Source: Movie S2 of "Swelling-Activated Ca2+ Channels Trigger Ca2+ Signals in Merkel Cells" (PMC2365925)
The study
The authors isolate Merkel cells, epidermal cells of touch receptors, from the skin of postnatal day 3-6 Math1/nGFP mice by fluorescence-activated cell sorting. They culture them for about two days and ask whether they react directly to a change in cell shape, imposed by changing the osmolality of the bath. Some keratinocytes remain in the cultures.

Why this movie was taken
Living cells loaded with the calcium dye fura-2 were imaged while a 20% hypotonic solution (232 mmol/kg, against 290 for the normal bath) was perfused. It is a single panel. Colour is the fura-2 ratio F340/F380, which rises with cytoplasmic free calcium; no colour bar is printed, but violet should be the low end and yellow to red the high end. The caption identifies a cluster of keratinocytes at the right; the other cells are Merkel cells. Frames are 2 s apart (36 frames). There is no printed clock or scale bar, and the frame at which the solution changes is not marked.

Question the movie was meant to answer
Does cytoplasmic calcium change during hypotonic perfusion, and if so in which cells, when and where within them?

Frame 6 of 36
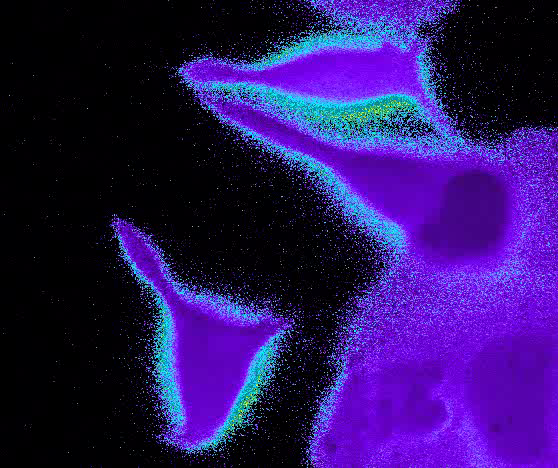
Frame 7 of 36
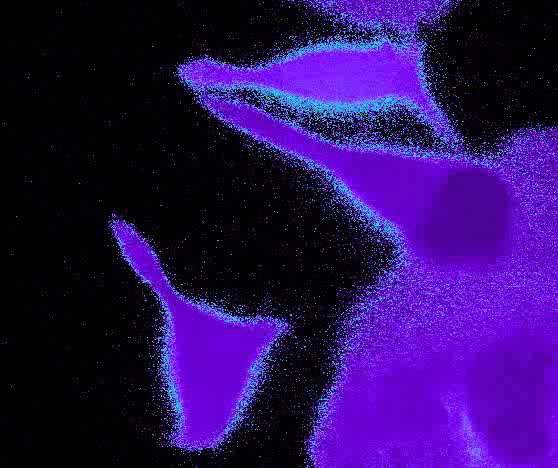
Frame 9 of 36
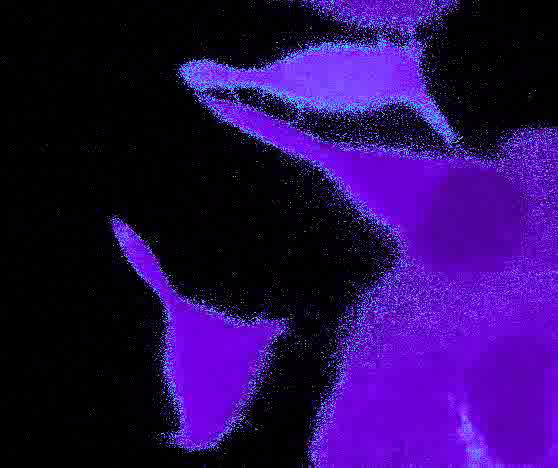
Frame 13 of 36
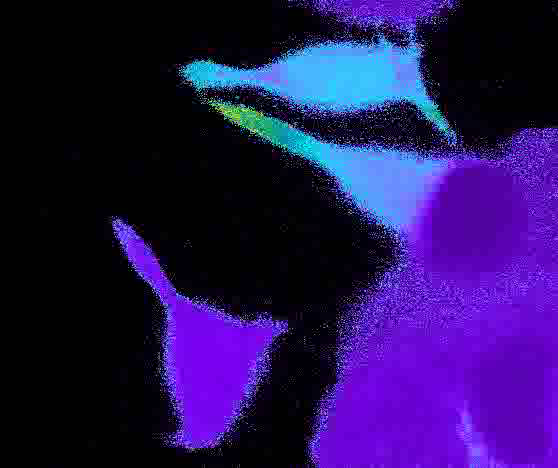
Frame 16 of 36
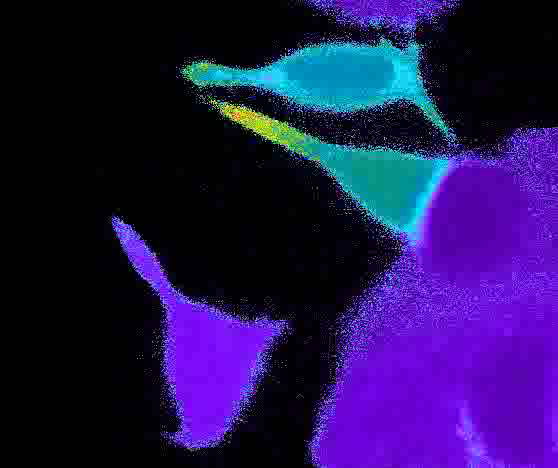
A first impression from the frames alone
Calcium rise begins in the distal process and advances toward the body. The process tip is clearly above rest at frame 10, the high zone lengthens along the process by frames 11-12, and the body is clearly raised by frames 12-13. The background describes calcium only at cell level, so a process-first response is worth following. Clustered mechanosensitive or voltage-gated channels, store release, or simply more membrane per volume could produce it. The lead is seen; the mechanism is inference.

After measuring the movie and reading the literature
Calcium rises first in Merkel cell processes
When cultured touch-receptor (Merkel) cells are swollen with dilute solution, calcium climbs in the outer part of their processes a few seconds before it climbs in the cell body, as the source paper already reports; why it does so is not settled by this movie.

What this movie cannot test comes first: it has no local puff, blocker, cell height or raw wavelength images, so the cause of the pattern stays open. A geometric model that suits the cell in question fails in a neighbour.

What is seen: calcium rises in the distal process before the body in 3 of 3 responding Merkel cells, securely in two and weakly in one. In the long-process cell, process and body start at nearly equal ratios (0.59 and 0.55). The distal process then passes 0.25 above rest at frame 9.5, the middle at 10.0, the neck at 11.4 and the body at 12.2, a lead of about 5 s. The lead survives dropping all frames before 11 in 18 of 18 settings for this cell and 18 of 18 for the lower-left cell; it holds in 15 and 13 of 18 for the two processes of the upper cell, with ties otherwise. Keratinocyte cytoplasm stays flat. Focus and registration faults affect frames 5-7 and, more weakly, frame 10, but do not account for the later frames. Opposite-facing processes and a late leftmost cell argue against a solution sweep.

Orderly advance toward the body is clear only in the long-process cell. In the upper cell the tip leads, but its thin neck rises least while the body rises on its own, so no simple wave crossed it. The upper tip also lies close to its bright neighbour, so glare may help it.

Could thinness explain the lead? In the long-process cell, uniform membrane influx scaled by width fits well (R2 0.91-0.96, against 0.51-0.61 without scaling). In the lower-left cell the spatial fit is modest (at most 0.41), and in the upper cell it is worse than no pattern at all. Visible width is therefore not a general explanation. Fine protrusions at process ends (Fig. 2C), more channels, or local release could add calcium at the tip. EGTA abolishes the whole-cell response and thapsigargin leaves about a fifth (Fig. 4), but neither was tested by region.

The source paper already states that in dendritic Merkel cells transients were often seen in processes before global calcium rose, citing confined volume, local regulation or channel density, and shows cells from this movie in Fig. 3. A dendrite-first order is also reported for fura-2 in hippocampal neurons.

Verdict: a real observation, already in the source paper. Only the axial timing and the lagging neck are added, from single cells.

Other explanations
1. More swelling-activated or voltage-gated channels at the outer process: about 30% as a substantial contributor. For: width fails in cell A, where the tip bulb leads and the thin neck lags; B's early rise ratio exceeds its width ratio. Against: extra influx raises B's fit only from 0.955 to 0.969 and trades off with diffusion. No channel localisation exists here.
2. Store release starting distally, or weaker clearance or buffering there: about 20% as a contributor. For: thapsigargin cuts the transient to about 20% (Fig. 4). Against: that is a whole-cell measure, with no subcellular test.
3. A wave travelling from tip through neck to body: about 10% as the sole cause. For: ordered thresholds in B. Against: A's neck is lowest while both ends rise; B's body starts a small rise at frame 10; with almost no diffusion the B model still gives R2 0.92.
4. Sweep of arriving solution: under 5%. A's processes point opposite ways and both tend to lead; leftmost cell C responds last; at least 95% of the bath is replaced in 5.5 s.
5. Focus, registration, glare or background artefact: under 5% as the cause in B and C, about 20% as a contributor at A's tip. False rims are plain in frames 6-7, but the lead persists with frames before 11 excluded, and resting ratios match. Background subtraction could not be repeated without raw images.

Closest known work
Nearest: PMC2365925 (opened; the source). Same cells, stimulus, observation and candidate causes. Left as new: the axial timing of cell B, and the lagging neck of cell A, which argues against a simple wave and against width alone.
PMC9795003 (opened passages): fura-2 in cultured hippocampal neurons; field-stimulated calcium appears first in dendrites, then sub-membrane, centre and nucleus. Same order; other cell and stimulus.
PMC3796547 (opened passages): spontaneous calcium activity decreases from growth cone to soma in chick neurons, tested against surface/volume ratio. Same geometry-or-channels question; other signal.
PMC11089000 (opened passages): astrocyte signals propagate from distal processes to soma over seconds. Same direction; in vivo.
PMC10732429 (opened passages): Merkel cell model of hypotonic calcium transients; no process-first result in the passages read.
PMC10800296 (word search only, no match): oral Merkel cells under mechanical stimulation.

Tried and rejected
My first draft called geometry largely sufficient from cell B alone. Running the same model on A and C contradicted this, so the claim and its probability were lowered. Hue alone as a scale was rejected because the palette is not monotonic in brightness. A first axis for cell C missed its process and was redrawn. Solution sweep, rim artefact and a pure tip-to-body wave were tested and judged poor explanations. Diffusion and extra influx could not be fixed separately.

